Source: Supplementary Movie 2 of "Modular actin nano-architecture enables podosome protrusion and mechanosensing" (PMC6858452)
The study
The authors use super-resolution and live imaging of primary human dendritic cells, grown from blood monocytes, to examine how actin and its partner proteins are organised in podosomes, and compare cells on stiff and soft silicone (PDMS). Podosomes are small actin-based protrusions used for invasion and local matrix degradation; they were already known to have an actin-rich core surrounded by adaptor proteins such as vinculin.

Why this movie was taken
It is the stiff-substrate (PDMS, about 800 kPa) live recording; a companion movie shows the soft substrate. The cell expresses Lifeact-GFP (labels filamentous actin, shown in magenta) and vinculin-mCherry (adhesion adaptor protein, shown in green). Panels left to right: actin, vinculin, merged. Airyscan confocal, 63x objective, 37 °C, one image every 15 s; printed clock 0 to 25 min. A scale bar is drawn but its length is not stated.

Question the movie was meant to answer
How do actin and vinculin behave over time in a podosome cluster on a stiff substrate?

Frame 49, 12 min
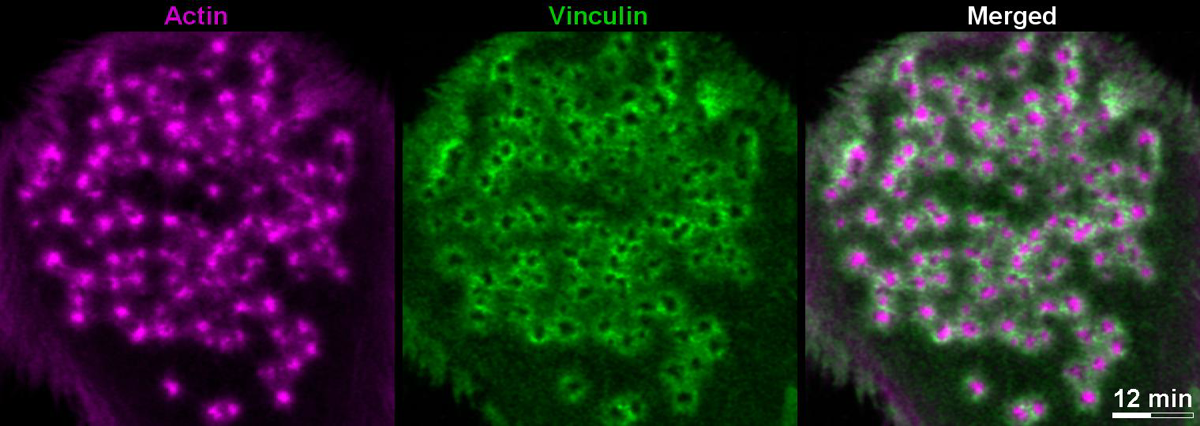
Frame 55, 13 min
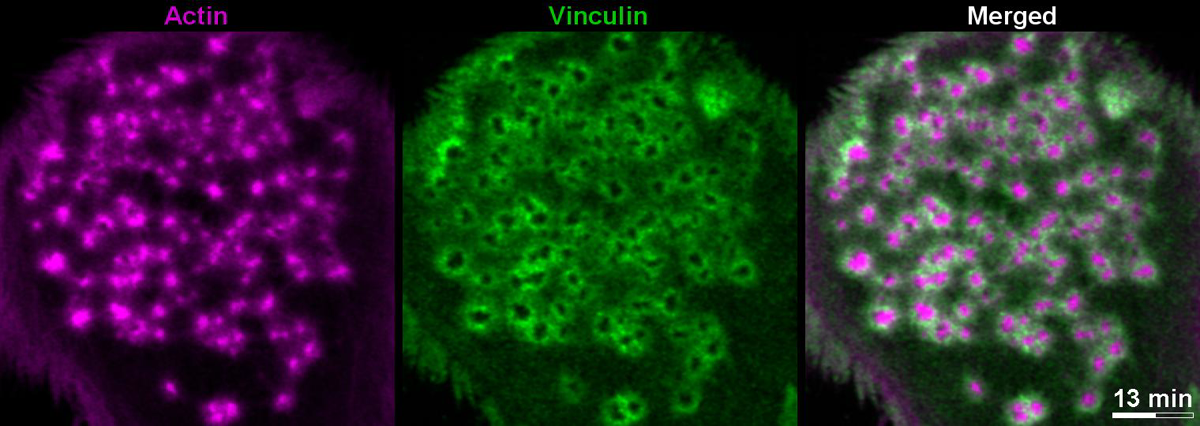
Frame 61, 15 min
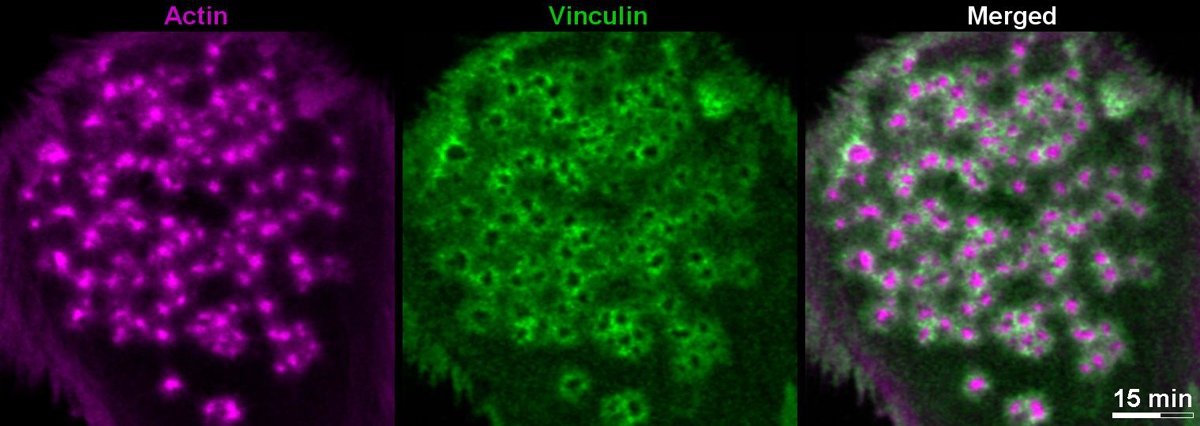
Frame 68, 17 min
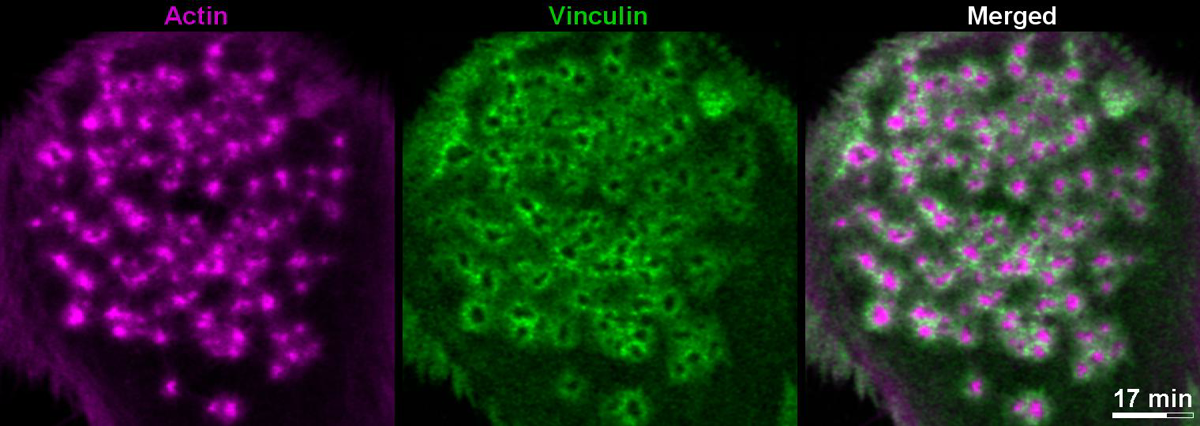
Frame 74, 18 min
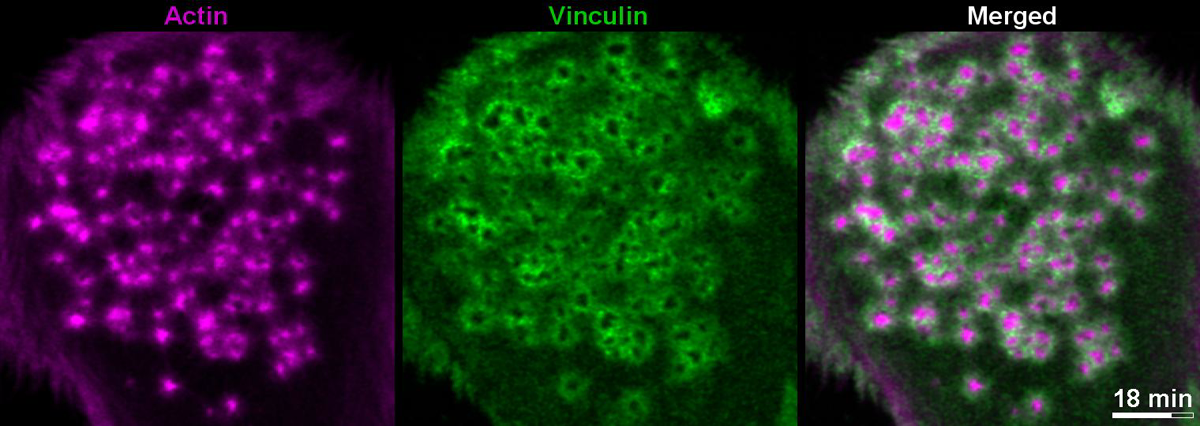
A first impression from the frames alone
Podosomes standing alone seem to outlive crowded ones and stay at a fixed site. Frames: a small core appears inside the gap around frame 46, and a core is visible at essentially that site in every later sheet frame to frame 100. It brightens (51-57), dims (about 61), recovers (66-77) and fluctuates again. My earlier notes called this repopulation temporary, which seems wrong: the core dimmed but the site stayed occupied for about 13 min. The isolated podosome below the cluster also keeps its site for the whole movie, while crowded cores between them split, hollow or disperse within a few minutes. Knowledge: neighbouring podosomes are linked by actomyosin filaments and draw on shared actin and Arp2/3. Inference: crowding may destabilise a podosome through lateral pull, fusion or splitting, or competition, so an unlinked podosome fluctuates without dying. The neighbouring group below the cluster dies out, so being sparse is not sufficient.

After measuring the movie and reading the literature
Lone podosomes persist, but many crowded ones do too
In one cell, two podosomes standing apart hold their sites for 14 and 25 minutes, but 15 podosomes with ordinary neighbours last at least 20 minutes too; in this cell and one other, the cores lost fastest are dim ones close to a brighter neighbour.

The claim that lone podosomes outlive crowded ones is not established. It rests on two podosomes in one cell, and no movie here removes neighbours or inhibits myosin, so cause is untested.

The two objects are real. The gap core appears at frame 44 and its site is occupied in all 57 remaining frames, with a possible split or handover near frame 81. The podosome below the cluster is present in 100 of 100 frames, though it becomes multi-lobed several times, as crowded cores do. Drift and brightness change are negligible. The paper itself shows the birth of this gap core, as a flow example in Supplementary Fig. 13a, but not its later persistence.

Crowded cores are not generally short-lived: 15 of the 16 tracks of at least 20 min have ordinary neighbours, and the soft cell has 18 long tracks. By eye most of six examples hold, one may be chained. Some sparse cores die early.

Across all cores, in 2 of 2 cells, 4-min survival rises from about 0.45 beside a touching neighbour to about 0.7 at 18 px (about 0.7 um), then is flat to 35 px. Beyond that there are 6 and 10 tracks, too few to judge. Shuffled simulations give a flatter curve, and re-rendered real positions restore it. Below 12 px most endings are merges at the rate unresolved spots would give.

Core strength dominates: strong cores almost never fade at any density. Dim cores beside brighter ones fade at 0.20-0.21 per minute, but the simulations reach 0.14-0.20, so most of that contrast is strength. After adjusting for strength, neighbours within 35 px still raise fading in both cells, outside all 16 simulations. Other settings were less clear: density within 30 px had no consistent effect, and on soft at a high threshold spacing mattered little. I had supposed the lost dim cores to be split fragments; they were not born nearer to other cores than the rest (29/53 against 108/212; 21/45 against 136/228), so that idea failed. Equally, strong cores may clear their own space.

The nearest known work, from the same group, shows neighbouring podosomes fluctuating together, and a later model couples them by actin diffusion. What is left as possibly new is a modest link between survival and close spacing in two cells. I found no plot of it in the passages read, which is not proof of absence. Laser removal of neighbours, scoring dim and bright cores separately in more cells, would decide.

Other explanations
(1) Crowding itself raises the risk of fading (lateral pull, actin competition): about 25%. For: neighbour coefficient beyond 16 of 16 null runs, cluster-bootstrap SD 0.09 and 0.14. Against: strong cores are unaffected, no gain past 18 px, brighter members of pairs fade slightly less than in nulls, and near-neighbour hazard overall (0.106 in both cells) is not above the nulls (0.087-0.109); what differs is that spaced cores fade less (0.041, 0.047 against 0.096-0.126).

(2) Reverse direction: strong long-lived cores keep or clear space around them. Fits the same numbers; untested. Included in the 65% description, not separable here.

(3) Tracking error alone: under 10%. It gives the merges below 12 px (real 0.20-0.22/min, null 0.19-0.20) but not the neighbour term or the full slope. Null imperfect: it reuses fragmented real tracks and simplified spots.

(4) Isolation is protective in itself: under 10%. One clear isolated podosome here; most other 'isolated' detections are short, dim, mainly cell-edge objects. In the sparse group below the cluster, of seven other tracks listed, two end by frame 11, four at frames 31-56 and one at 64.

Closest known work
PMC5062568 (opened by keyword), same group, dendritic cells: neighbouring podosomes fluctuate together, distant ones do not, with actomyosin links. Nearest known result; what is left as new is only survival against spacing, not found in the passages read.
PMC10202956 (opened by keyword): waves from actin diffusion and contractility; neighbours correlated. A possible mechanism, no survival by spacing in passages read.
PMC1779809 (opened by keyword), osteoclasts: clusters arise by fission and radial fibres of adjacent podosomes meet. Fits births beside existing cores; no survival by density found.
PMC3609734 (opened by keyword), mouse DC podosomes: matches gave no spacing analysis.
PMC4103095 (search only, a check, not opened): automated invadopodia dynamics.

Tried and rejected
Lifetime against density within 30 px: no correlation (rho 0.04); NN correlation (0.36) was partly circular because NN was averaged over the track, so landmark survival was used. Detection settings: with strength adjusted, density within 30 px was null at two of three settings per movie or more (stiff -0.06, -0.28, -0.22; soft -0.04, +0.16, +0.01); the NN term was positive at all six but weak on soft at the high threshold (raw 0.12, SD 0.06; survival 0.39 beyond 32 px there, no better than crowded). In the cause-specific model the NN term for fading was about zero (0.00 stiff, 0.18 SD 0.12 soft) while the neighbour count was positive. Satellite explanation: failed. Positive control: re-rendering real positions recovered the real slope. First crop of the isolated podosome was badly framed, redone.

